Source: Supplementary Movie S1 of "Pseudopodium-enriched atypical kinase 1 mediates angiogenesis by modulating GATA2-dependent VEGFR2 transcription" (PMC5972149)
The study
The authors lower or remove PEAK1 in zebrafish, mice and human endothelial cells and test what it does in new vessel formation. In zebrafish, they inject morpholinos (antisense oligonucleotides) at the one-cell stage and image the vessels of living embryos.

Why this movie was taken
It is the control for a matching movie of a peak1-knockdown embryo. A Tg(fli1:nls-egfp) embryo, in which endothelial cells carry GFP in their nuclei (green), was injected with control morpholino. The imaging concerns the intersegmental vessels (ISVs), which sprout from the dorsal aorta or posterior cardinal vein; no structure is labelled in the frames. Single panel, confocal time lapse from 24 hours post-fertilization, stated interval 5 min. The printed clock (h:mm:ss) runs from 0:00:00 to 4:45:00; the file has more frames than that interval needs, so some are probably repeats. Scale bar 50 µm.

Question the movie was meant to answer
In a control embryo, how do the positions and number of endothelial nuclei in the ISVs change over time, if at all?

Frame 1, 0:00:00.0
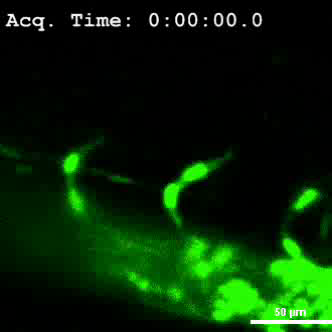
Endothelial cells are building the trunk's intersegmental vessels, with GFP marking their nuclei. At about 24 hours post-fertilization, sprouts normally leave the dorsal aorta and climb between the somites, drawn by Vegfa. Notch signalling helps limit how many cells become leading tip cells, while stalk cells follow and keep the connection to the aorta. On reaching the dorsal side, tip cells branch and join their neighbours as the dorsal longitudinal anastomotic vessel. Sprouts from the posterior cardinal vein usually come later, so these are probably primary, aorta-derived sprouts.

A sprout can gain nuclei when cells migrate in from the parent vessel or divide within it. This control embryo sets the normal rate of both, for comparison with peak1 knockdown.

The sprouts are already under way. Three are clear, each with two nuclei in single file, probably a tip cell and a follower. The nuclei are elongated along a bent path, consistent with cells squeezed along the chevron-shaped somite boundary. Faint GFP outside the nuclei traces thin extensions ahead of the leaders in two sprouts. No row of nuclei lies dorsally, so the anastomosis has probably not formed. Ventrally, nuclei of the axial vessel region crowd into saturated clusters that cannot be counted reliably.

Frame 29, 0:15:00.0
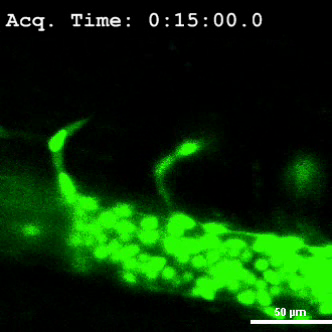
The sprouts show no clear gain of nuclei or net climb in these 15 minutes. Leaders, followers and axial nuclei shifted together, so most of the displacement is the embryo moving or growing in its mount. In the sprout farthest from the crowded end, two nuclei stay in single file and the leader keeps its thin dorsal extension. Its follower now lies against a dense bed of axial nuclei, consistent with a stalk cell close to the parent vessel. That bed came into view within minutes, too fast for proliferation, so a changing focal plane probably revealed existing cells.

In the middle sprout, the follower's compact nuclear GFP became a dim, elongated smear. Nuclear envelope breakdown at mitosis would also disperse NLS-GFP, but the cell has not rounded up, the leader's nucleus also looks smaller, and the third sprout has blurred out nearby. Focus loss is likelier; two daughter nuclei reappearing there would favour division.

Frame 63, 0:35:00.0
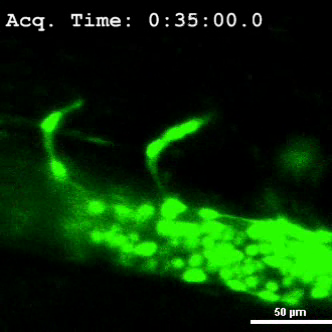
The middle sprout now shows more nuclear GFP than its two compact nuclei gave before, but the follower is unlikely to be the source. The follower's nucleus has returned as one compact body, already by 0:25, in the place it held at 0:10 once embryo movement is removed. The leader's signal above it has lengthened to about 20–25 µm, nearly twice its earlier length, with two faint lobes that straddle the leader's old position. A daughter squeezed up from the follower should have lain on the follower's side and pushed the leader ahead. Either one leader nucleus has stretched, a second nucleus lay partly out of focus, or the leader divided. Division has least support, because the leader's GFP never dispersed, no chromosome separation is seen, and the sprout's dimming at 0:15 coincided with blurring of the third sprout.

The other clear sprout keeps two nuclei at nearly constant spacing. Correcting for the shift shared with axial nuclei leaves only about 2 µm of climb. Its follower looks freer of the axial bed mainly because nearby nuclei there faded from focus, and a faint stalk still trails toward the vessel.

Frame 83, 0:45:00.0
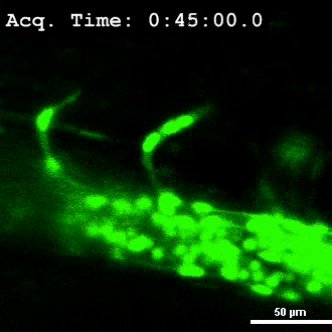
The sprouts add no separately standing endothelial nucleus in these 10 minutes, yet the middle sprout's upper body still looks large for one nucleus. A narrow dim gap now separates it from the follower. The body is smoother and about 20 µm long, and covers roughly one and a half times the follower's nuclear area, with a shallow dip in its width about where the two lobes met at 0:25–0:35. Two tightly apposed nuclei therefore fit at least as well as one elongated leader nucleus stretched in a thin migrating cell; without a gap, the count stays unconfirmed at two or three.

Neither sprout climbs measurably: leaders and followers move with the axial nuclei, as the embryo shifts about 4–5 µm. Both leaders keep thin processes ahead of their nuclei, so the cell front can probably explore while the nucleus stays put. In the other sprout, the follower's nucleus has dimmed without rounding up. Focus loss is probable, though NLS-GFP release at early mitosis cannot be excluded. The pale stalks still connect both sprouts toward the axial vessels.

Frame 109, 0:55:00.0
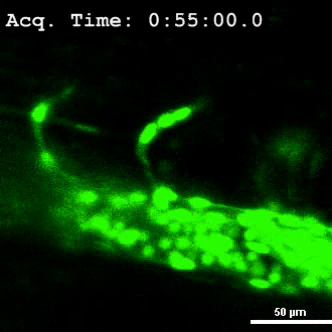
The middle sprout now probably holds three endothelial nuclei, because its long upper body has a clear waist separating two lobes beyond the follower. The body keeps nearly its earlier length and the lobes their earlier places, their centres about 10 µm apart, so the waist sharpens the hint of two apposed nuclei seen since 0:25. When the second one arose is not shown: no chromosome separation was seen, so a pre-existing pair better resolved in this focal plane is as likely as an unseen division, and one bending nucleus remains possible. A persistent gap would settle the count.

After correction for embryo movement, the middle sprout's nuclei advance together by only about 2 µm, consistent with slow migration along the somite boundary. The other sprout keeps two nuclei at almost constant spacing. Its follower stays dim without giving rise to a new pair, which favours focus loss over mitosis.

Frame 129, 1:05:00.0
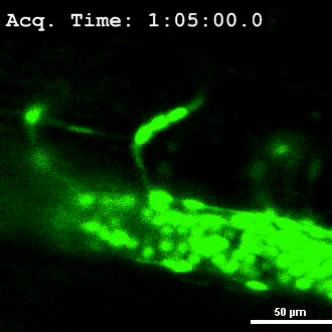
The middle sprout's case for three endothelial nuclei gets stronger. The waist that split its long upper body is still there, and the two upper lobes now sit about 12–13 µm apart, up from about 10. The gap below them has narrowed, leaving three almost evenly spaced nuclei in a chain. One bending nucleus should not hold a constriction and lengthen this way, although daughters from an unseen division and pre-existing neighbours still look alike. After correction for embryo movement, the leading nucleus climbs only 1–2 µm, so the cells are mainly respacing along the stalk. The process ahead of it is clearer.

In the neighbouring sprout, the leader's dorsal process has disappeared and the follower has faded further. Both losses at once favour drift out of focus, though retraction of the process cannot be excluded. A thin strand with an elongated swelling lies between these sprouts; its identity is uncertain, and it need not be a vascular connection. Farther along, a hazy signal has condensed into a compact spot, probably a nucleus of the third sprout returning to focus rather than a new cell.

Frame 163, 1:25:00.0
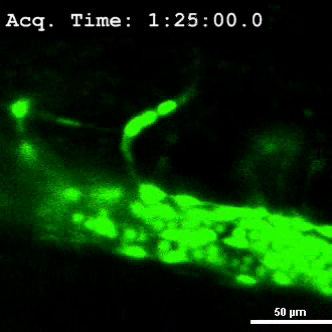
The middle sprout's leading endothelial nucleus has now separated from the chain, with a clean dark gap behind it and a shorter, rounder outline. The waist reported earlier has thus become a real boundary, and with the 0:45 gap below the middle nucleus, three nuclei is now the best count. Those lower two have drawn together again (about 11 µm between centres, from 12–13), so nuclei in the chain seem to shift and reshape individually. Division still cannot be told from late resolution of a pre-existing pair.

Corrected for embryo drift, the leader nucleus climbs no more than about 2 µm in 20 minutes, yet its dorsal process can be followed a little farther, probably as the cell front probes ahead.

The neighbouring sprout's follower has brightened again as a single nucleus, still about 26 µm from its leader, which supports focus loss over mitosis. The third sprout's compact spot has blurred back to haze, and no anastomosis is visible.

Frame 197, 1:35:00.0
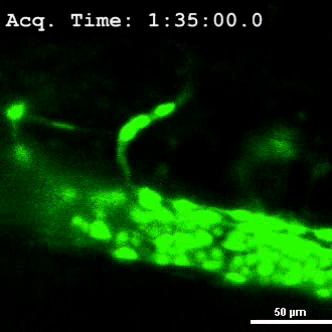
The middle sprout's leading endothelial nucleus is pulling away from the pair behind it, which supports counting three nuclei and treating them as belonging to cells that move semi-independently. The centre-to-centre distance from the leader to the next nucleus has grown from about 13 to 16 µm, while the lower two stay about 10 µm apart with a shallow waist between them. After correction for embryo drift, the leader advances about 1.5–2.5 µm while the pair stays put to within about 1 µm, so the gap opens mainly because the leader moves and its followers do not. Faint GFP bridges the gap, consistent with cells still in contact along the stalk. Nuclei may simply be sliding within elongated cells.

The neighbouring sprout is unchanged, with two nuclei about 26 µm apart. The third sprout's haze has brightened, probably from focus. Axial nuclei have shifted and some gaps opened between them, but crowding prevents counting or seeing any of them enter a sprout.

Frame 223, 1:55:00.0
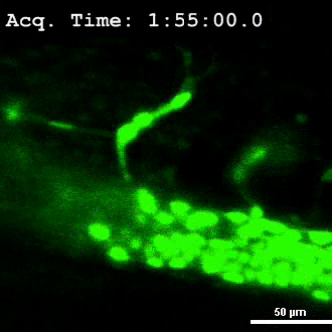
The leading endothelial cell of the middle sprout has moved its nucleus rapidly dorsally, the first substantial climb in this movie. Corrected for embryo drift, the nucleus travels roughly 12–14 µm in 20 minutes, nearly all after 1:45, and its distance from the next nucleus grows from about 16 to 27 µm. The lower two advance only about 2–4 µm, so the leader now drives the spacing, and the count stays at three.

The cell front went first: its thin dorsal process was clearer by 1:40 and forked by 1:45, before the nucleus moved up to the fork. This suggests that the tip cell anchors its front and then pulls its nucleus forward, probably by actomyosin contraction. The GFP-filled bridge behind it fits a cell body stretched along a still-connected stalk. The fork may be early dorsal branching, but no neighbour is contacted.

The third sprout now shows two probable nuclei and a thin stalk to the axial vessel, mostly through focus. The neighbouring sprout is fading, also probably from focus.

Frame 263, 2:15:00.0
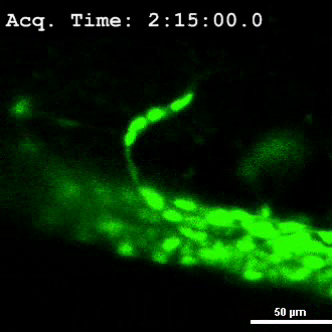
The middle sprout now probably contains four endothelial nuclei: its lower body has resolved into two unequal nuclei, beneath the upper follower and the leader. None appears to have just climbed in from the axial vessel, since the stalk below stays free of nuclei. Nor does GFP disperse or a cell round up to suggest a fresh division. That lower body was already large for one nucleus, and its boundary appears between 2:10 and 2:15, as axial nuclei also become better separated, so reduced saturation or a focal shift probably exposed a nucleus already there. My earlier count of three may have been low.

The leading cell has paused after its surge, keeping its forked process until at least 2:10. By 2:15 its spacing to the next nucleus has shortened from about 26 to 17 µm. The followers did not catch up: relative to surrounding tissue the upper follower stays in place while the leader's nucleus sits about 5 µm lower. Partial recoil of a stretched cell would do this, although its dorsal end may instead have tilted out of focus, since the fork also fades.

The stalk now visibly reaches an elongated axial nucleus, a possible future recruit that has not entered. The third sprout's two nuclei sharpen at 2:10, then blur out of focus.

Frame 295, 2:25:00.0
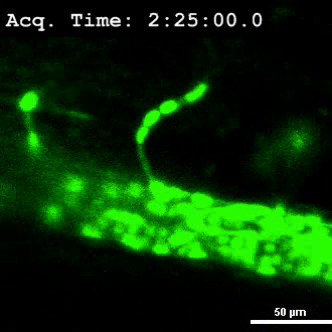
The middle sprout now holds four endothelial nuclei with more confidence. The unequal lower pair is separated by a clear constriction, and its centres have moved from about 10 to 12 µm apart, so late resolution of four cells fits better than my earlier count of three. No nucleus entered: the stalk below stays free of nuclei, about 24 µm long, and its base still meets the axial vessel. There an axial nucleus now merges with brighter neighbours, so it cannot be judged as a recruit.

Corrected for embryo drift, the leading nucleus climbs about 3–4 µm and the upper follower about 2 µm, while the lowest barely advances. The chain is thus stretching along the somite boundary, slowly compared with the earlier surge.

The neighbouring sprout's two nuclei are back, about 25 µm apart and joined by a thin stalk, confirming that focus caused its fading. The fuller axial bed is also probably focal, not proliferation. The leader there looks rounder, but that alone does not show mitosis.

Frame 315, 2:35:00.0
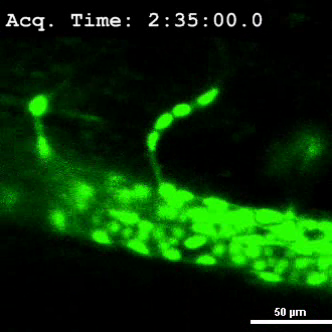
The middle sprout's four endothelial nuclei now stand apart. The lowest has moved from about 12 to 14 µm behind its neighbour, opening a narrow gap where there had been only a constriction. This confirms four as the best count, with no new arrival or division. Corrected for about 7 µm of embryo drift, the two middle nuclei advance only 1–2 µm and the leader barely moves, so the leading cell is again nearly stationary after its surge.

The lowest nucleus has lengthened and extends slightly toward the aortic end, shortening the nucleus-free stalk from about 24 to 20 µm. A stalk cell stretched between its leading neighbours and its base could produce this, though backward nuclear sliding is equally possible.

The neighbouring sprout keeps two nuclei about 26 µm apart. Its leader's nuclear GFP stays compact, giving no sign of mitosis, and a faint dorsal process is visible again, so its loss at 1:05 need not have been lasting retraction. Ventral axial nuclei are better resolved, probably through focus, but none visibly enters a sprout.

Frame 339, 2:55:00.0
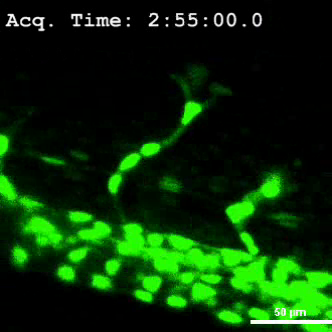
The middle sprout's leading endothelial cell has made a second dorsal surge, again with its front ahead of its nucleus. At 2:45 the leader's process reached out as a fork while its nucleus sat about 20 µm ahead of the next. By 2:55 the nucleus has moved some 17 µm farther from the lowest cell, reached the fork and turned triangular, opening the gap behind it to about 34 µm. The repeat strengthens the idea of a tip cell that secures its front, then brings its nucleus up. The fork could be early branching toward the anastomosis; no join is visible. The followers spread only slightly, a thin stalk persists, and the count stays at four.

The third sprout, refocused, shows at least three nuclei; its angular middle body covers more than one and a half times the leader's nuclear area, so it may hide a fourth. Its leader gains only about 2–3 µm on it. The lowest nucleus lies against the axial bed, possibly a recruit, but its entry was not seen.

In the axial region, small round bodies and haze thin out between 2:45 and 2:55 while the oval nuclei among them and the third sprout stay sharp. Focus alone explains this poorly; the round bodies are probably fli1-expressing blood-lineage cells leaving the vessel, since blood cells occupy the posterior cardinal vein region at this stage (PMC6331844).

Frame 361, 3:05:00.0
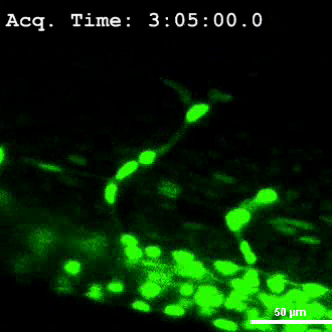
The middle sprout's leading endothelial cell keeps moving dorsally, and its nucleus now seems to be entering one arm of the fork. Corrected for about 5–6 µm of embryo drift, the nucleus travels roughly 5–7 µm in 10 minutes, widening the gap to the next nucleus from about 34 to 41 µm. Its triangular outline has become an oval tilted along that arm, while the opposite process reaches about 5 µm farther. This fits a tip cell extending arms both ways at the dorsal side, an early step toward the anastomosis, but no join is visible.

The three followers keep nearly constant spacing, joined to the leader by a thinning GFP bridge, so the leader alone stretches the chain. The count stays at four, and the axial nucleus at the stalk's base has not entered.

The third sprout keeps three visible bodies with little climb. Its middle one has become rounder but stays compact and over one and a half times the leader's area, so two overlapping nuclei fit better than mitosis. The neighbouring sprout and axial nuclei near it have faded through focus and drift. Closer to the third sprout, where oval nuclei remain sharp, the round bodies between them keep disappearing and leave streaky signal, consistent with blood-lineage cells moving off during the scan.

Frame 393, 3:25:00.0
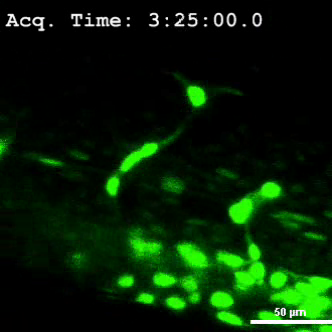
The middle sprout's leading endothelial cell has brought its nucleus to the base of its fork and now spreads an arm to either side, the shape expected before the dorsal anastomosis, though neither arm meets a neighbour. Corrected for about 3–4 µm of drift, the nucleus climbs about 7–8 µm, mostly after 3:15. Its outline turns from tilted oval to upright and compact, so my idea that it was entering one arm now looks less secure. That arm has lengthened and thinned while the opposite one looks shorter, probably through protrusion balanced by retraction, although focus could hide a tip.

The followers climb only 2–3 µm. The upper two press together with a waist between them, showing how readily separate nuclei can look like one; the count stays at four.

The third sprout keeps three visible bodies. Its lowest nucleus has shortened and sits about 26 µm from the middle one, up from about 22, beside the axial bed. It is therefore not climbing, and may be sliding back toward the parent vessel. The axial bed is sparser for two reasons: nuclei below the middle sprout are blurring out of focus, whereas nearer the third sprout oval nuclei stay sharp and only the round bodies between them are gone, probably blood-lineage cells that have left.

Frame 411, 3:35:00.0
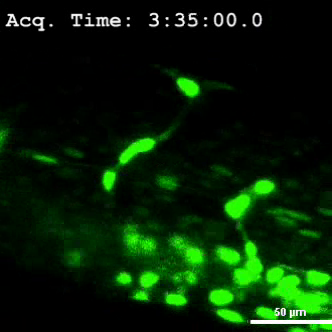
The middle sprout's leading endothelial cell is still advancing dorsally while favouring one arm of its fork. Corrected for about 4 µm of embryo drift, its nucleus moves roughly 4 µm, and its upright outline has become an oval tilted toward that arm, whose faint tip now reaches about 9 µm farther. The opposite arm barely moves. A nucleus pulled toward the side gaining traction would look like this, and its return to this tilt means I dismissed entry into an arm too firmly at 3:25. No neighbour is contacted.

The followers climb about 2–3 µm. The upper two now form one arched body with almost no waist, but the count stays at four because they were clearly separate earlier.

The third sprout keeps three nuclei with little net movement. Its lowest stays beside the axial vessel at the end of a thin stalk, so it is still not climbing. One long axial nucleus now appears as a dim and a bright body; the unequal brightness favours two overlapping nuclei separated by focus, although division cannot be excluded.

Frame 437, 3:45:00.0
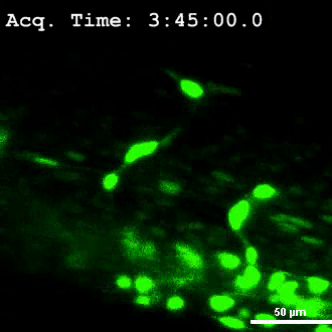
The middle sprout's leading endothelial cell has slowed, and its fork looks more evenly balanced. Corrected for about 3 µm of embryo drift, its nucleus climbs only about 2 µm. The arm it favoured at 3:35 now ends about 4 µm closer to the nucleus, while the opposite one extends slightly, consistent with arms alternately probing and retracting, although a faint tip could be out of focus. No neighbour is contacted. The upper followers still form one body, the lowest has rounded up slightly behind a wider gap, and the count stays at four. The upper bridge to the leader has faded, more likely through thinning or focus than separation.

In the third sprout, the middle nucleus becomes narrower and points down its stalk, settling back about 2 µm, while the leader stays put. Tension from below could stretch it this way. The count stays at three, with no entry from the axial bed. The axial pair flagged as a possible division at 3:35 has merged into one dimmer, elongated body, favouring focus.

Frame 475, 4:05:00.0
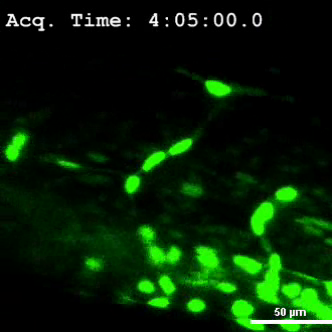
The middle sprout's uppermost follower has moved up the stalk, so the chain is now stretched by followers as well as by the leader. The merged upper pair lengthened by 3:55 and was split by a clear gap at 4:00. Corrected for about 14 µm of embryo drift, its dorsal end advances roughly 8 µm, while the lowest nucleus does not climb. The count stays at four, because these nuclei were distinct before merging.

The leading nucleus advances only about 3 µm. One arm of its fork reaches farther, and a faint fragment lies beyond the other, perhaps its thin tip or a neighbour's process; no join is visible. A faint bridge persists, so the follower is probably still connected.

The neighbouring sprout has drifted back into view with a two-lobed body about 18 µm long near where its single leader nucleus lay at 2:55. This may be two nuclei, from an unseen division or a follower that moved up, or a chance overlap.

In the third sprout, the middle body has become bean-shaped and is twice its leader's area, which favours two overlapping nuclei over bending. The lowest merges with an axial nucleus lined up behind it, a possible recruit. Below the middle sprout, an axial-region nucleus sharpens near the stalk's path, but its earlier blur indicates focus, not entry.

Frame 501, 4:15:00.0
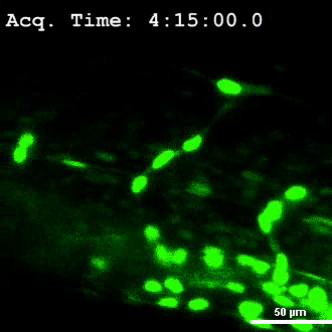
The middle sprout is stretching along its lower stalk as its cells advance at different rates. Corrected for about 4 µm of embryo drift, the uppermost follower climbs about 3 µm and the leader about 2 µm, while the lowest nucleus stays put. Gaps between the three followers therefore widen slightly, and the count stays at four. The bridge beneath the leader is clearer, supporting continued connection rather than a detached tip cell. One arm of the fork has thickened near the nucleus, with a faint line continuing beyond it, so the fragment seen at 4:05 is more likely its thin tip; the opposite arm has faded. Neither joins a neighbour.

In the third sprout, the bean-shaped middle nucleus now has a stepped, two-lobed outline. Two overlapping nuclei become more plausible, making three a minimum count, but bending or division remains possible. The body at its base, possibly the lowest nucleus plus the candidate recruit, looks more separate from the axial bed without climbing, so no entry is shown.

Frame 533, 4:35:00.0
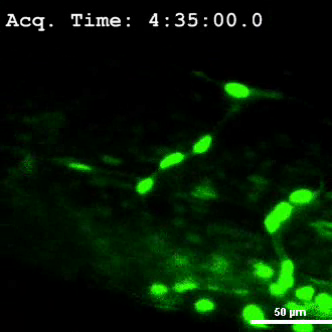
The middle sprout's leading endothelial cell has almost stopped climbing while its followers slowly close up behind it. Corrected for about 4 µm of embryo drift, the leader's nucleus shifts only 1–2 µm, mostly along the vessel's future dorsal line. The uppermost follower climbs about 3 µm, the middle one about 2 µm, and the lowest less than 1 µm. The count stays at four. Both fork arms persist, and the one that had faded at 4:15 is clearer again with little change in reach, so focus rather than retraction probably dimmed it. Neither arm joins a neighbour.

In the third sprout, the middle body has straightened and lost most of its step while moving about 2 µm toward the leader. It still covers twice the leader's nuclear area, as it did at 4:15, so two overlapping nuclei remain the better reading despite the smoother outline. Its stalk lengthens and the base body merges with an axial nucleus, with no entry. A faint process now rises from the leader.

The neighbouring sprout, its signal broken into two spots about 10 µm apart at 4:20 before it dims, and many axial nuclei fade together without moving, which favours focus loss over cell loss.

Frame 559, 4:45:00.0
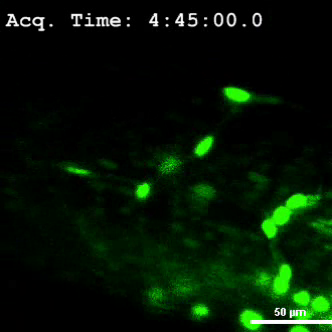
A follower in the middle sprout may be entering mitosis as the movie ends. Its nuclear GFP began to break up by 4:40, and by 4:45 a dim, speckled haze about 15 by 12 µm replaces a compact nucleus. NLS-GFP spreading through a rounding cell after envelope breakdown could look like this, and the nuclei on either side stay sharp. Against it, the haze's core remains elongated along the sprout (about 12 by 8 µm), the lowest nucleus has shrunk by about a fifth since 4:35, and several axial nuclei turn hazy, so focus loss is nearly as likely. No daughters appear, so the count stays at four.

Corrected for about 3 µm of drift, the uppermost follower climbs about 3 µm and the leader about 1 µm, while the lowest nucleus barely moves. One fork arm has faded, through retraction or focus, and no join is visible.

The third sprout's middle body now resolves into two nuclei about 10 µm apart. They were probably overlapping all along, since the body had been nearly twice the leader's area since 2:45 and no GFP dispersal preceded the split. That makes three nuclei above its stalk. Its base body is two-lobed but has not climbed.

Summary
Endothelial cells build intersegmental vessels by climbing between the somites as connected chains, with a tip cell exploring ahead and followers maintaining the stalk. At 0:00, three sprouts are already under way. Through 1:35 the middle sprout's nuclei barely climb and mainly respace. Its leader then surges dorsally at 1:45–1:55, slips back about 5 µm or tilts by 2:15, and surges again at 2:45–2:55, its forked process ahead of the nucleus each time. From 2:55 to 3:35 the leader climbs a further 15 µm or so in steps, with arms spread to either side, an arrangement expected before the dorsal anastomosis, but no join is seen. It then slows, while the uppermost follower climbs about 8 µm by 4:05. From 0:45 to 4:45 the leader's nucleus moves about 56 µm relative to nearby tissue, roughly 0.23 µm/min, close to the 0.19 µm/min reported for control tip cells (PMC4325377). The chain's span, from lowest nucleus to leader, grows from about 24 µm at 1:05 to 42 at 2:25, 75 at 3:35 and 83 at 4:45. The third sprout lengthens less.

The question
Partly answered. Nuclear positions clearly change: the middle sprout's leader and followers spread apart along the stalk (compare 1:05, 2:25, 3:35 and 4:45), while its lowest nucleus scarcely climbs. Number is less certain. The middle sprout shows two nuclei at 0:00 and four by 2:25–2:35, matching the three or four cells of most control vessels, where tip cells usually divide (PMC4325377). Here no chromosome separation or entry from the axial vessel was seen, and some extra nuclei were probably present but overlapping. The third sprout shows three nuclei above its stalk at 4:45, but two of them probably overlapped since 2:45, so no gain is shown; a two-lobed body lies at its base. The neighbouring sprout shows two nuclei about 26 µm apart until it leaves view, then a two-lobed body near its leader's place at 3:55–4:20, a possible gain or overlap. Drift, focus and saturation prevent a firm rate of gain.

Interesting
First, the leader's forked process precedes each nuclear surge. This could mean that adhesion at the front precedes actomyosin pulling on the nucleus, though aquaporin-driven water inflow also powers tip-cell advance in these vessels (PMC11841990). I am fairly sure of the order, from one cell, but the same fork may have served both surges, and the mechanism is open. Imaging membrane and myosin reporters, with myosin or aquaporins inhibited acutely, would test it.

Second, round bodies crowding the axial vessels disappear, clearest at 2:45–3:15, while oval nuclei near the third sprout stay sharp. Some GFP-positive bodies there are probably blood-lineage cells entering circulation, so counts of axial nuclei would overstate the endothelial pool. The knockdown movie shows similar clearing. My confidence is moderate, because focus shifts too; a gata1 reporter and fast imaging would settle it.

Third, a follower's nuclear GFP turns into a dim haze at 4:40–4:45 while the nuclei on either side stay sharp. Stalk cells may thus divide while the vessel stretches, perhaps replenishing a thinning chain. My confidence is low to moderate, because the haze is not clearly round, the lowest nucleus shrinks and axial nuclei also blur. A histone reporter, deeper stacks and another 30 minutes would settle it.

